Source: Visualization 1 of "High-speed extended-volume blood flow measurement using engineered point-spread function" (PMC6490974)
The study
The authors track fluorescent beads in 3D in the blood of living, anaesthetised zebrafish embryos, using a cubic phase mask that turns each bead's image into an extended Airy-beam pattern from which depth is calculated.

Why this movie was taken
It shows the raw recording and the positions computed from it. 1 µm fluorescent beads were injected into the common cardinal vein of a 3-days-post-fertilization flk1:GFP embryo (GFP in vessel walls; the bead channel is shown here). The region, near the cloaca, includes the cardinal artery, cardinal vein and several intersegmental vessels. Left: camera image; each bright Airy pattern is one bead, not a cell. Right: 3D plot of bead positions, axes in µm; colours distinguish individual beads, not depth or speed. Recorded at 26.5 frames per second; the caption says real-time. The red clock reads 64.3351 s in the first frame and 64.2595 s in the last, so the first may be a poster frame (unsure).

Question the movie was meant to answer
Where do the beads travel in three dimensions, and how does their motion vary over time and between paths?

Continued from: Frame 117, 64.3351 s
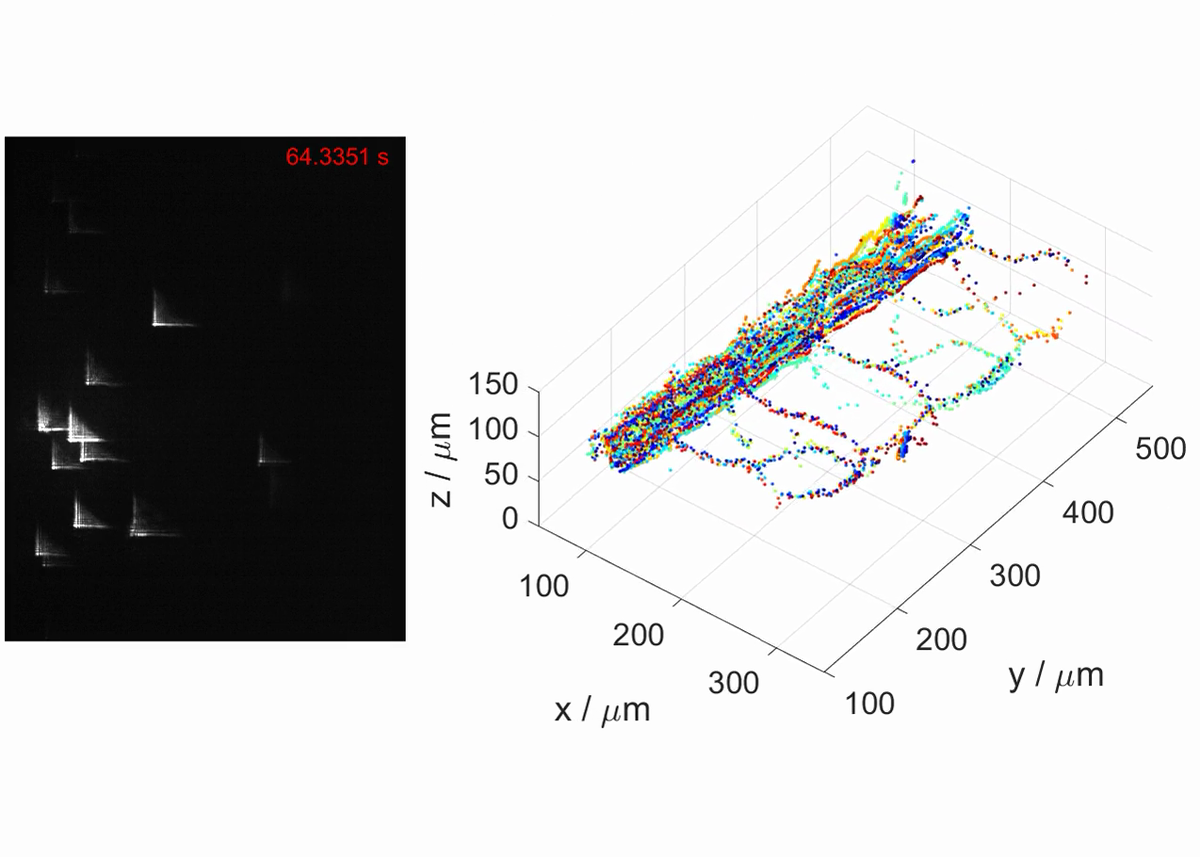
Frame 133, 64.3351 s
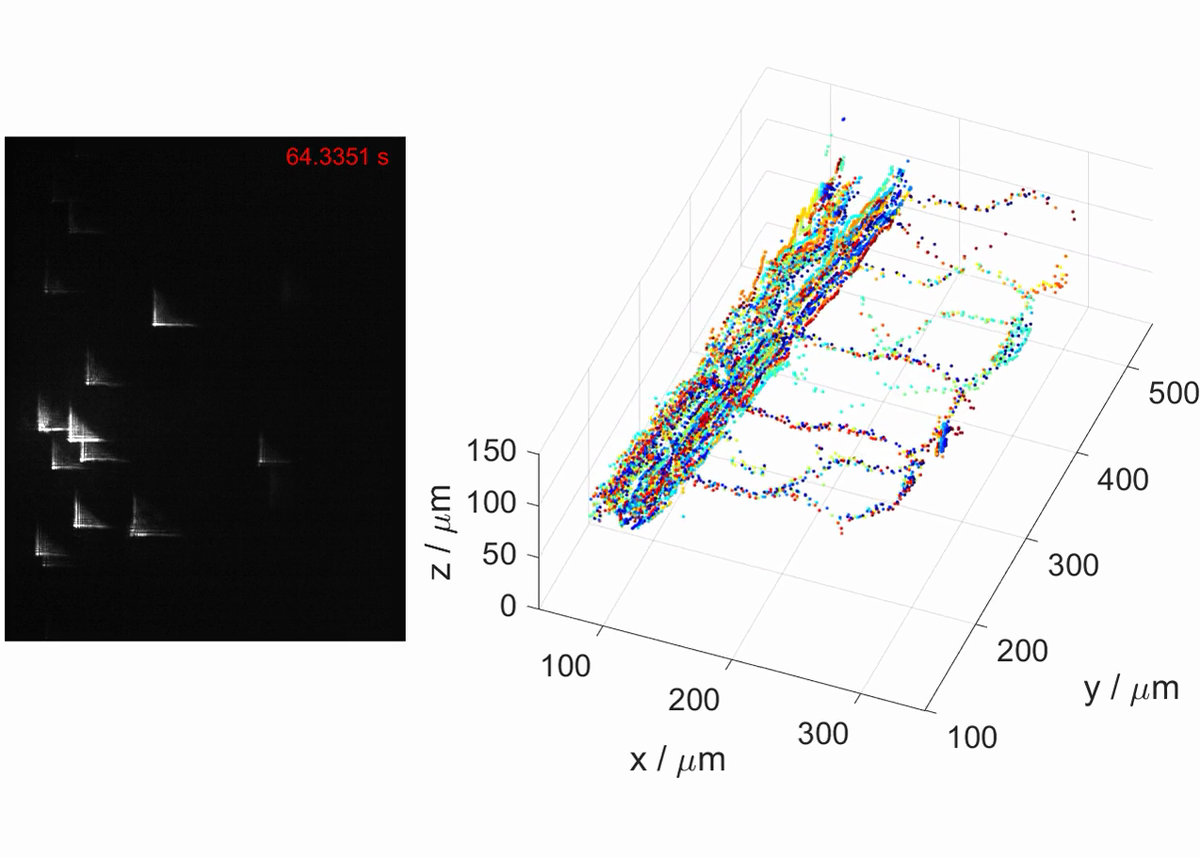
The blood again shows no movement, because the bead images and clock stay fixed while the plot turns. A seam reopens between the two axial vessels, supporting the earlier reading that their lumens stay separate and only overlapped in projection.

The dense bead group at the dorsal vessel is still narrow sideways but spans roughly 30 µm in depth, several times the width of a small vessel's bead path. A single bead stuck to the endothelium, its depth measured with error in each exposure, would give exactly such a streak. A short cross-bridge between left and right dorsal vessels, running along depth, could also do so, but it would need many beads to linger there, and the camera image shows only one.

The paired intersegmental routes cross again at this angle, so the inner arm looks continuous with the outer vessel's trunk path. A sparse trail still leads from the inner arm toward the trunk beside it, which keeps two separate vessels the better reading.

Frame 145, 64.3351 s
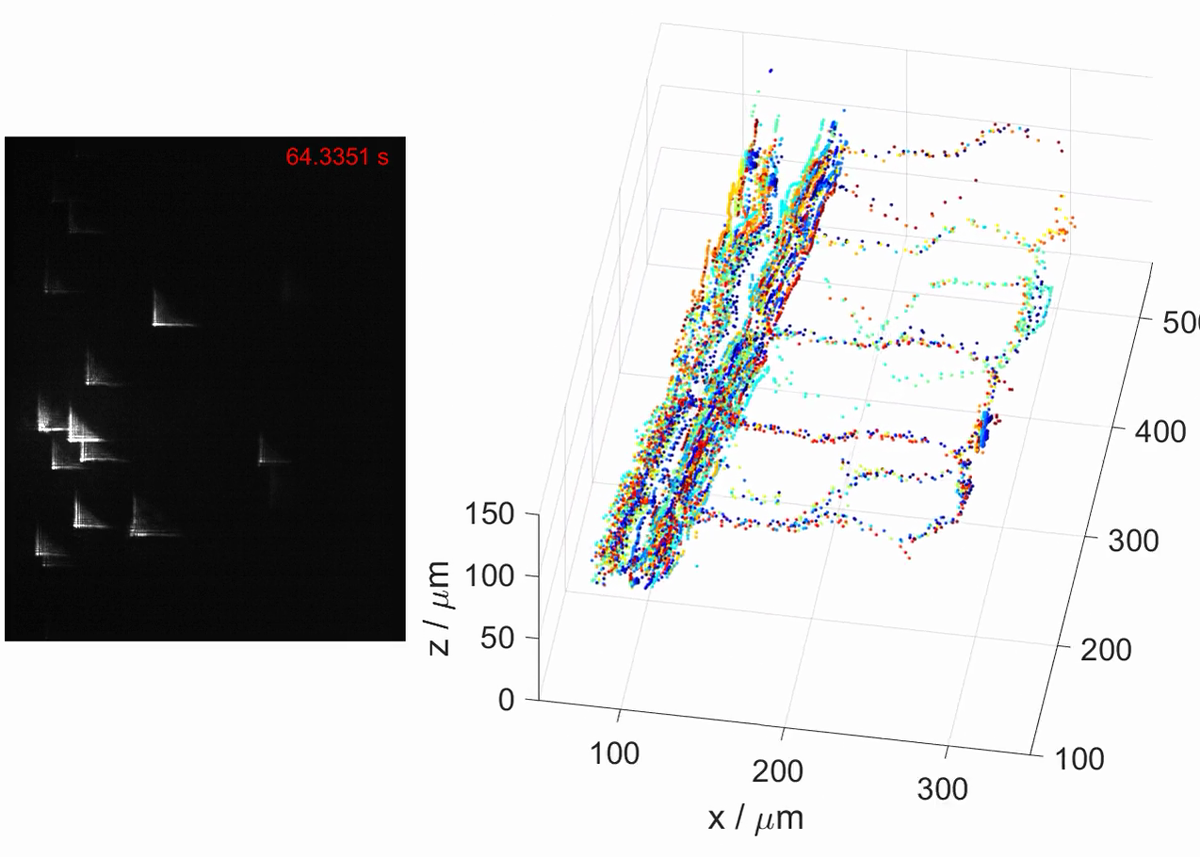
The blood is still not sampled in time: the bead images and clock stay fixed while the plot turns, so direction and pulse remain untested.

The turn does re-expose the proposed venous intersegmental vessel. As the gap between the axial vessels reopens along most of their length, a small cluster of beads still spans it about midway, in line with a well-used side path. The bridge has now reappeared after the lumens overlapped and separated, so it is probably a real drainage route into the farther vessel, the likely vein, though only moving beads can confirm that.

Farther along, the dorsal vessel seems to open into two closely spaced strands that enclose a narrow, bead-poor strip. In zebrafish, left and right dorsal vessels run side by side with cross-links, so this may be such a pair, although one broad lumen sampled mostly near its walls could look similar. The two paired intersegmental routes again cross partway, but the inner one's sparse trail now stands clear of the outer vessel near the trunk, as expected of separate vessels.

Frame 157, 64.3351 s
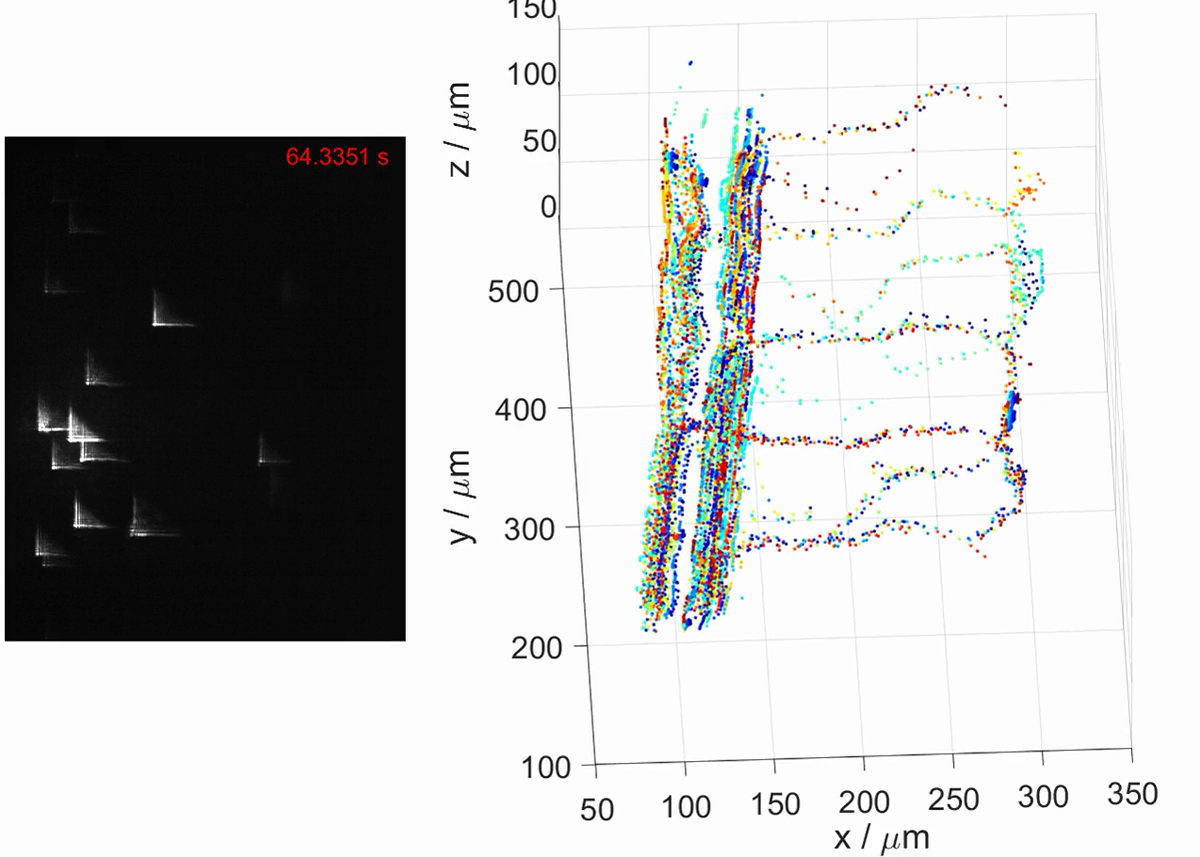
The embryo's two axial vessels run as separate channels through the recorded region, with the proposed venous link still bridging their gap about midway. The plot has turned so that dorsal–ventral separations show with little depth mixed in. The clock and bead images stay fixed, so direction and pulse remain untested.

Bead tracks in the likely vein look denser on one side of this link than the other. A tributary would add beads downstream of its junction, so drainage toward the denser side is plausible. However, the likely artery also becomes denser near a side branch, and branch flow alone probably cannot explain so abrupt a change. Altered bead speed, overlapping patterns or missed detections could contribute to both.

The two dorsal strands remain separated along the dorsal–ventral axis, which weakens the earlier left–right pair interpretation; a small loop, staggered vessels or one broad lumen fits better.

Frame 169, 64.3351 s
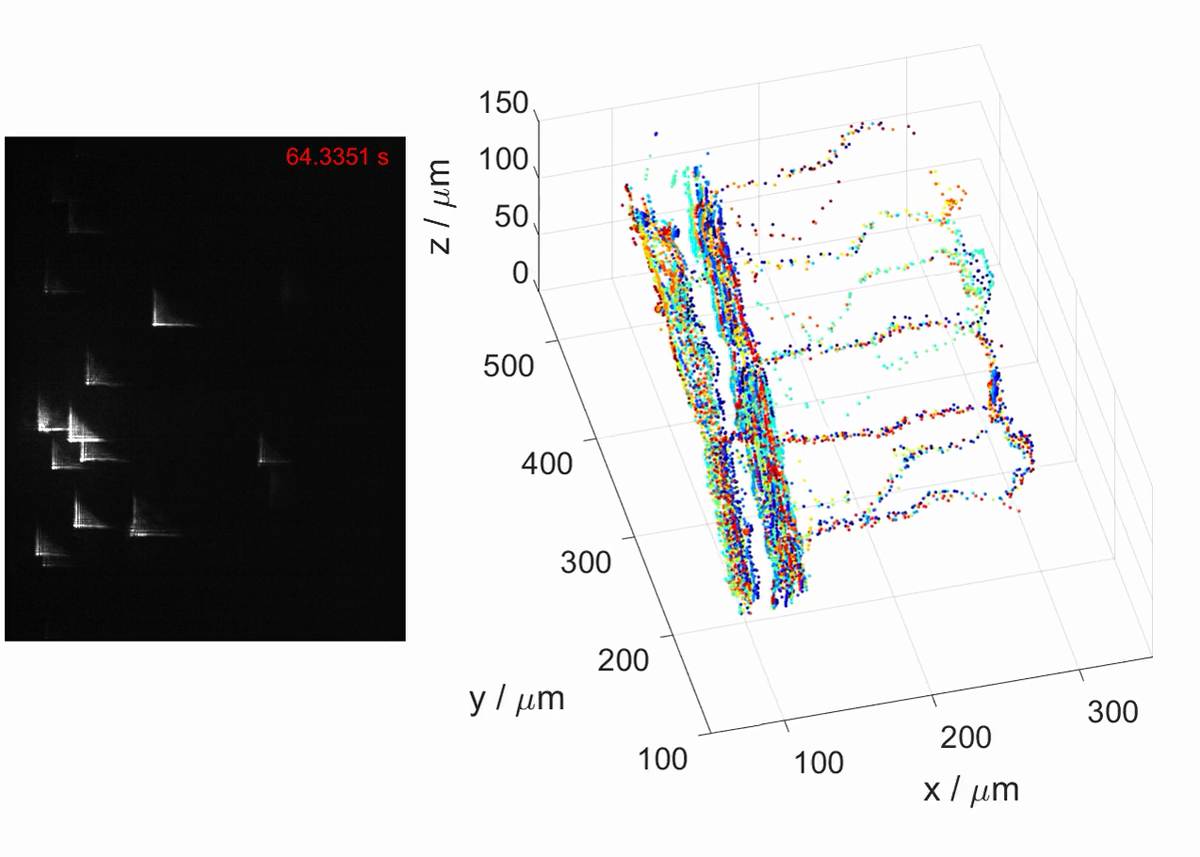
The circulation is still not sampled in time: the clock and bead images stay fixed while the plot turns to an oblique view. The two axial vessels remain separate, bridged by the proposed venous link, and both density changes persist through the turn, so neither is simply a projection effect.

Together these changes fit one flow arrangement. An artery should carry fewer beads after giving off a branch, and a vein should carry more after receiving one. If the head lies toward the denser end of both vessels, arterial blood would lose beads to the branch on its way tailward, while returning venous blood would gain them at the link. On the denser side of the link, a thin strand of beads follows the vein's artery-facing margin. This could be tributary blood keeping to its entry side, as laminar flow allows. However, similar marginal beads also occur on the other side of the link, and uneven detection could produce the density changes, so bead motion must settle direction.

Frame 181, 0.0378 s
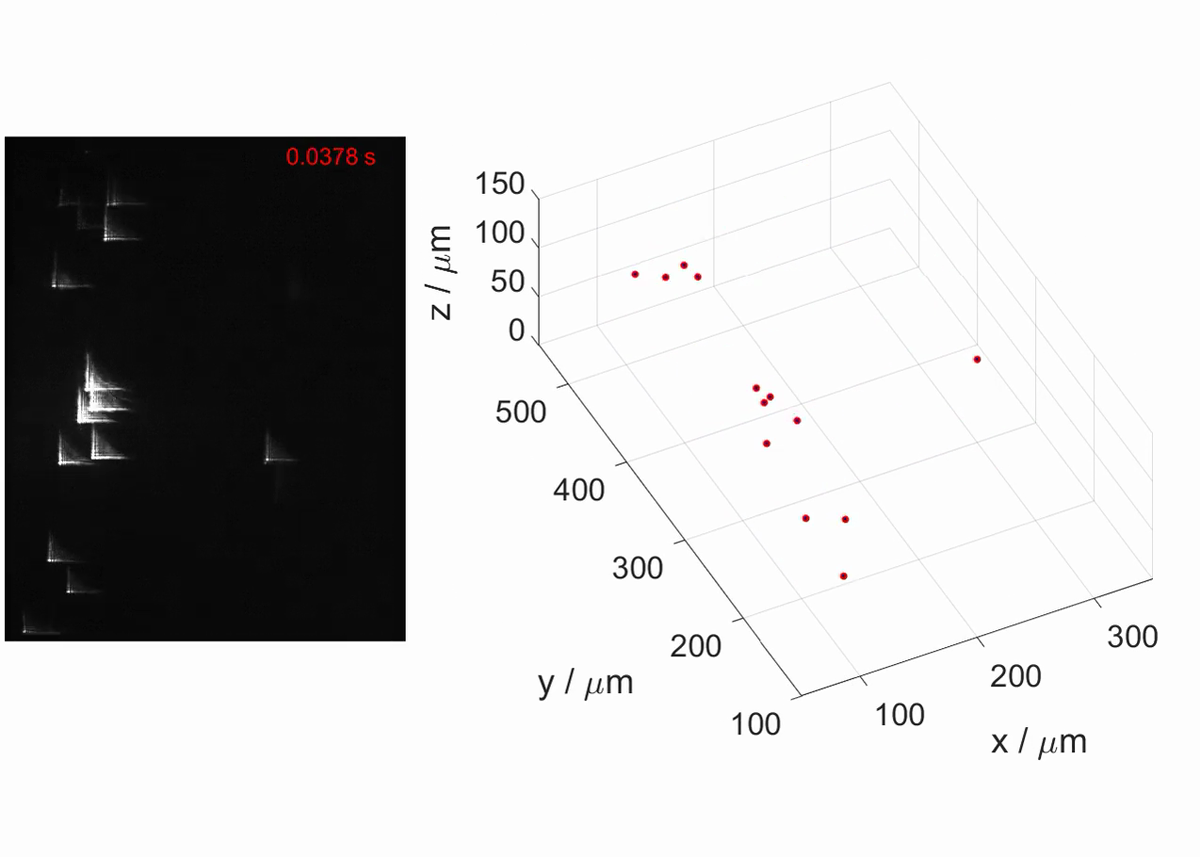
The circulation is now shown at the start of its recorded flow, with the clock at 0.0378 s and the accumulated vessel network replaced by single bead positions. The blood did not empty of beads; the earlier rotating plot was the end-of-recording summary, so differences between the two bead images are not motion.

About twelve of the thirteen plotted beads lie along the axial vessels, and one lies out near the dorsal vessel. This fits the trunk vessels holding most of the circulating blood volume, although a count at one moment does not measure flow.

The isolated bead sits close to the dense group at the dorsal vessel, and the camera shows a bead within a few micrometres of the same place at the recording's end, about 64 s later. This favours a bead lodged or lingering there throughout, perhaps stuck to the endothelium, although different beads could have occupied the site. Direction and pulse await successive positions.

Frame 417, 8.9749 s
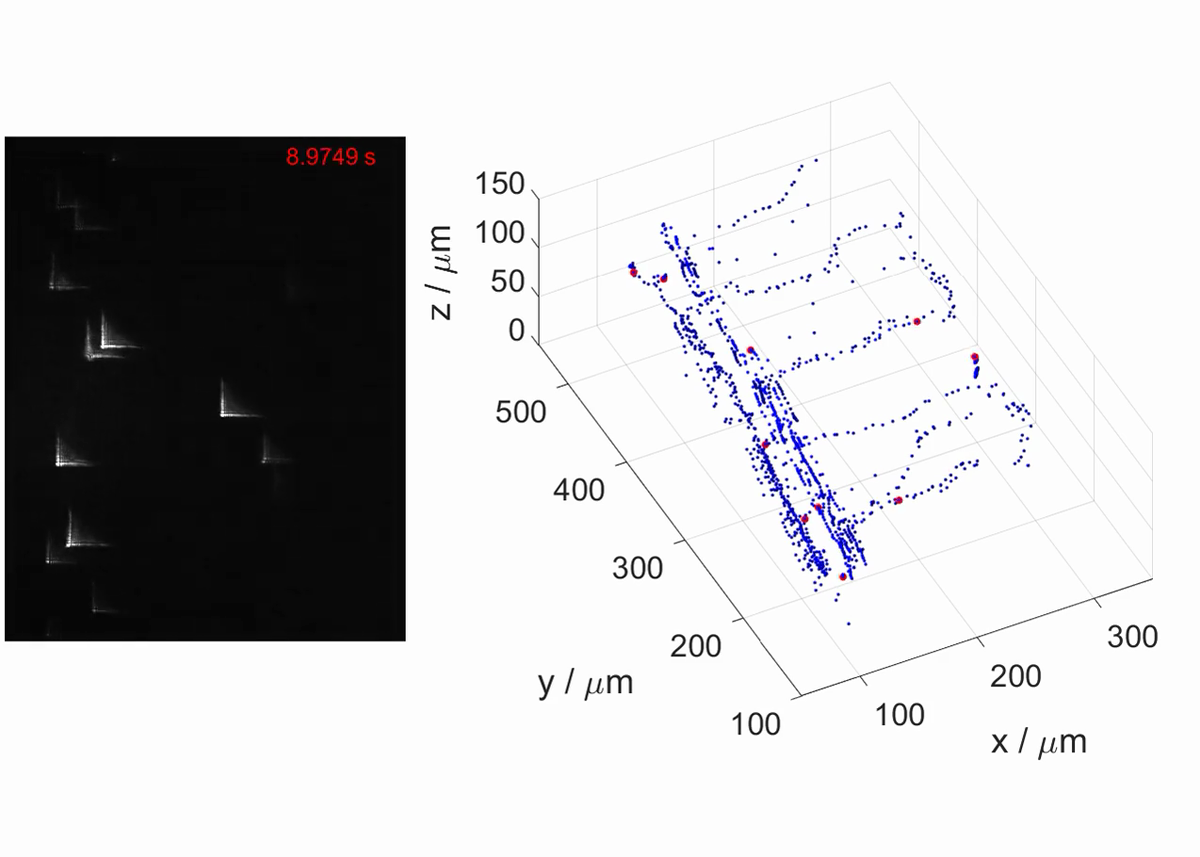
Blood carries beads round the whole loop, and single beads now reveal its direction. Within about 1.3 s one passes outward along the middle route, tailward along the dorsal vessel and inward along the next tailward route. Another leaves by the headmost route and, by about 1.4 s, has drained into the vein through the proposed venous link. The link is therefore venous, and arterial and venous side vessels alternate along this stretch, a pattern favoured in the zebrafish trunk [PMC6737902]. Beads move tailward in the artery and headward in the vein, which puts the head toward the denser end, as proposed.

Arterial beads advance in surges about twice a second, which probably marks the heartbeat.

Several beads stay in place: one at the dorsal vessel and at least three along the trunk, probably stuck to endothelium. My earlier trunk count therefore overstated circulating beads. The dorsal bead holds still in the camera image while its plotted depth spreads, so depth error explains that streak.

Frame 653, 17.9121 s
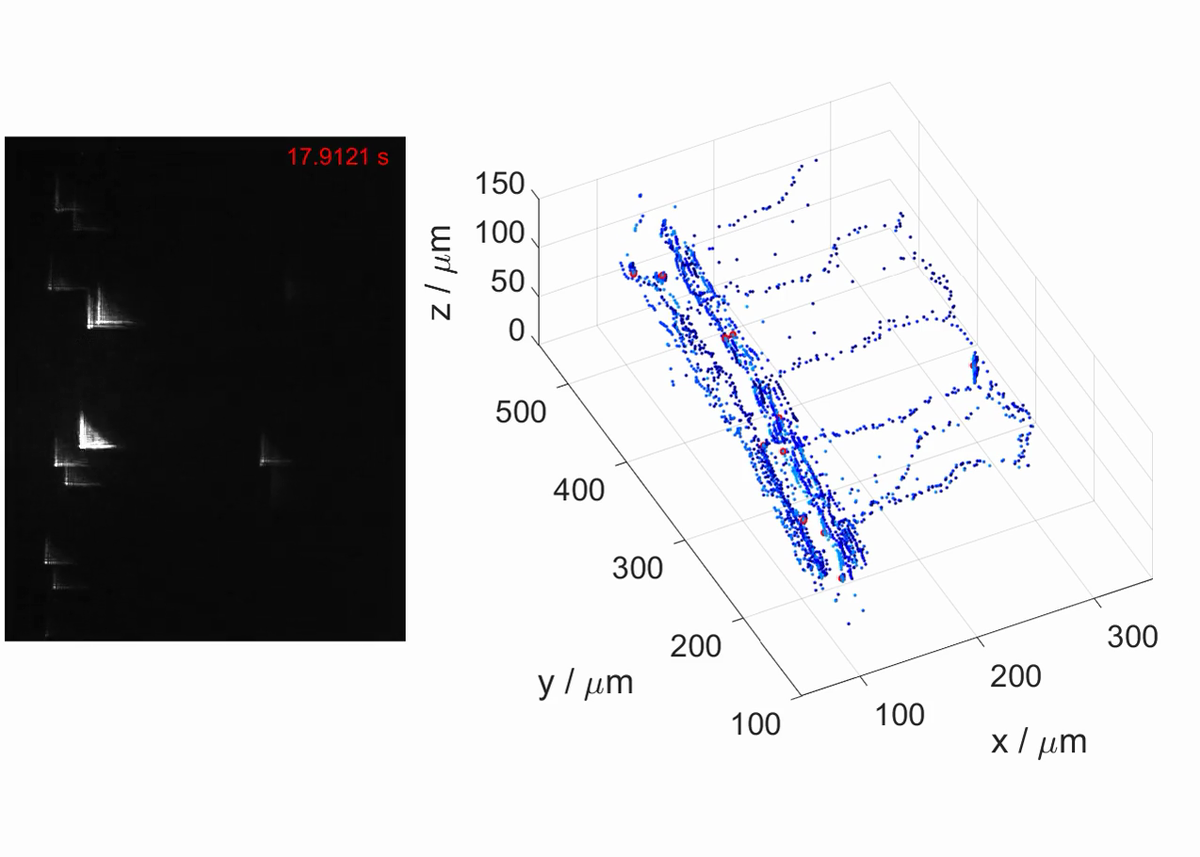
The circulation keeps sending most tracer straight along the trunk, and a smaller share makes short loops through the side vessels. The bead partway along the middle route at 8.97 s reaches the dorsal vessel, turns headward there and drains inward through the venous link by 9.9 s. A second bead travels outward along the headmost route at the same time and returns through the same link. The middle and headmost routes are therefore arterial, and one vein collects from the arterial vessels on both sides of it. Another bead repeats the headmost loop at about 12.7–14.3 s, while the two most tailward routes gain little.

New tracks also fill the vein's formerly sparse tailward half. Trunk traffic is irregular: several beads pass together near 12 s, but only a couple near 15 s. With so few beads, this reflects chance arrivals and says little about changes in flow.

At least five trunk beads hold their places while others pass, so they are probably stuck to the endothelium. The fixed dorsal bead's plotted depth keeps stretching, which further supports depth error.

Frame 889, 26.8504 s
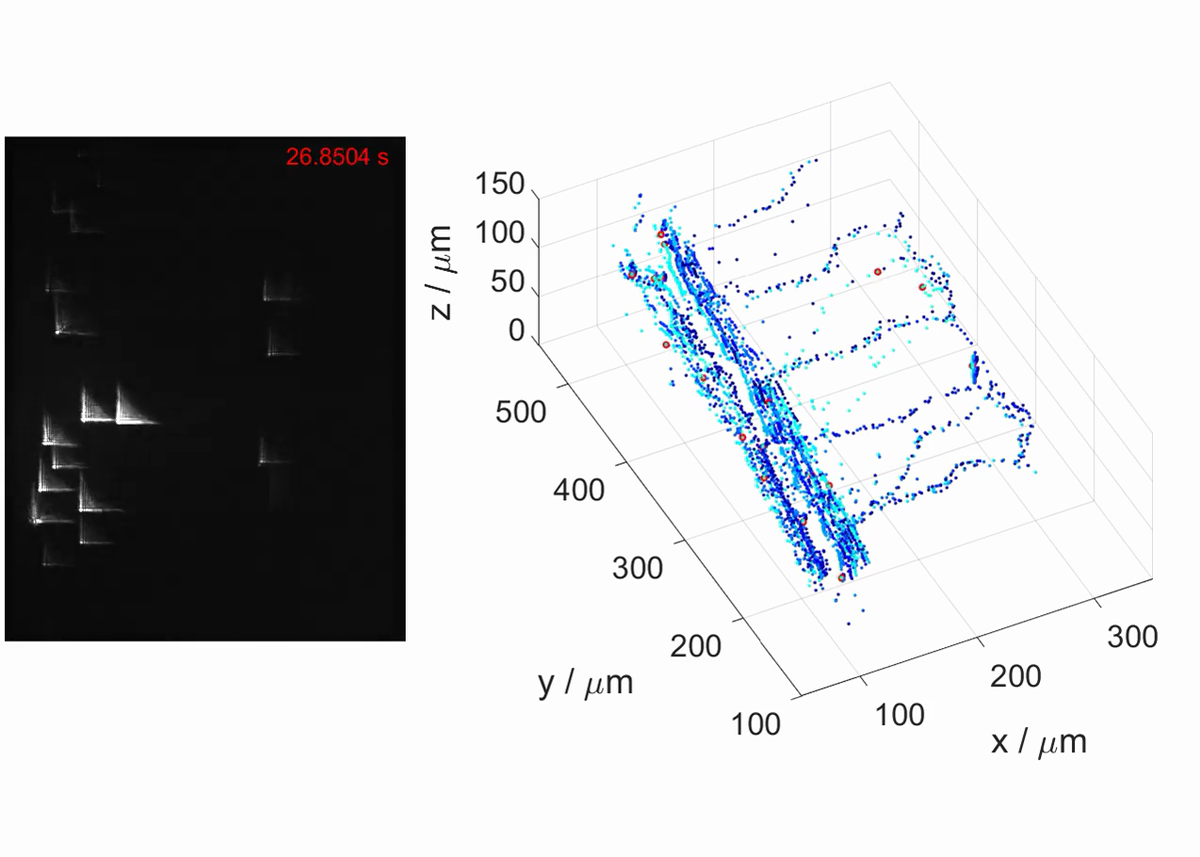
Blood passes from arterial to venous side vessels in under a second. At 20.3–20.8 s a bead goes out along the middle route, tailward along the dorsal vessel and inward along the next tailward route. At 21.1–22.0 s another goes out along the headmost route and drains through the venous link. Each covers roughly 200–300 µm, so these narrow vessels carry blood at a few hundred micrometres per second. The tailmost route carries a bead outward near 19.5 s, as an arterial vessel should.

One bead is beside the dorsal vessel at 25.3 s and two are there at 26.85 s. The two recent arrivals lie at nearly the same dorsal level but are plotted at apparently different depths, perhaps in left and right dorsal vessels, though depth error is possible. New sparse points between established branches could likewise mark an additional vessel or poorly localised beads.

Trunk traffic stays irregular, sparse at 20.9 s and crowded by 26.85 s, and arterial beads still surge about twice a second. Five trunk beads and the dorsal bead remain in place, as expected of beads stuck to endothelium.

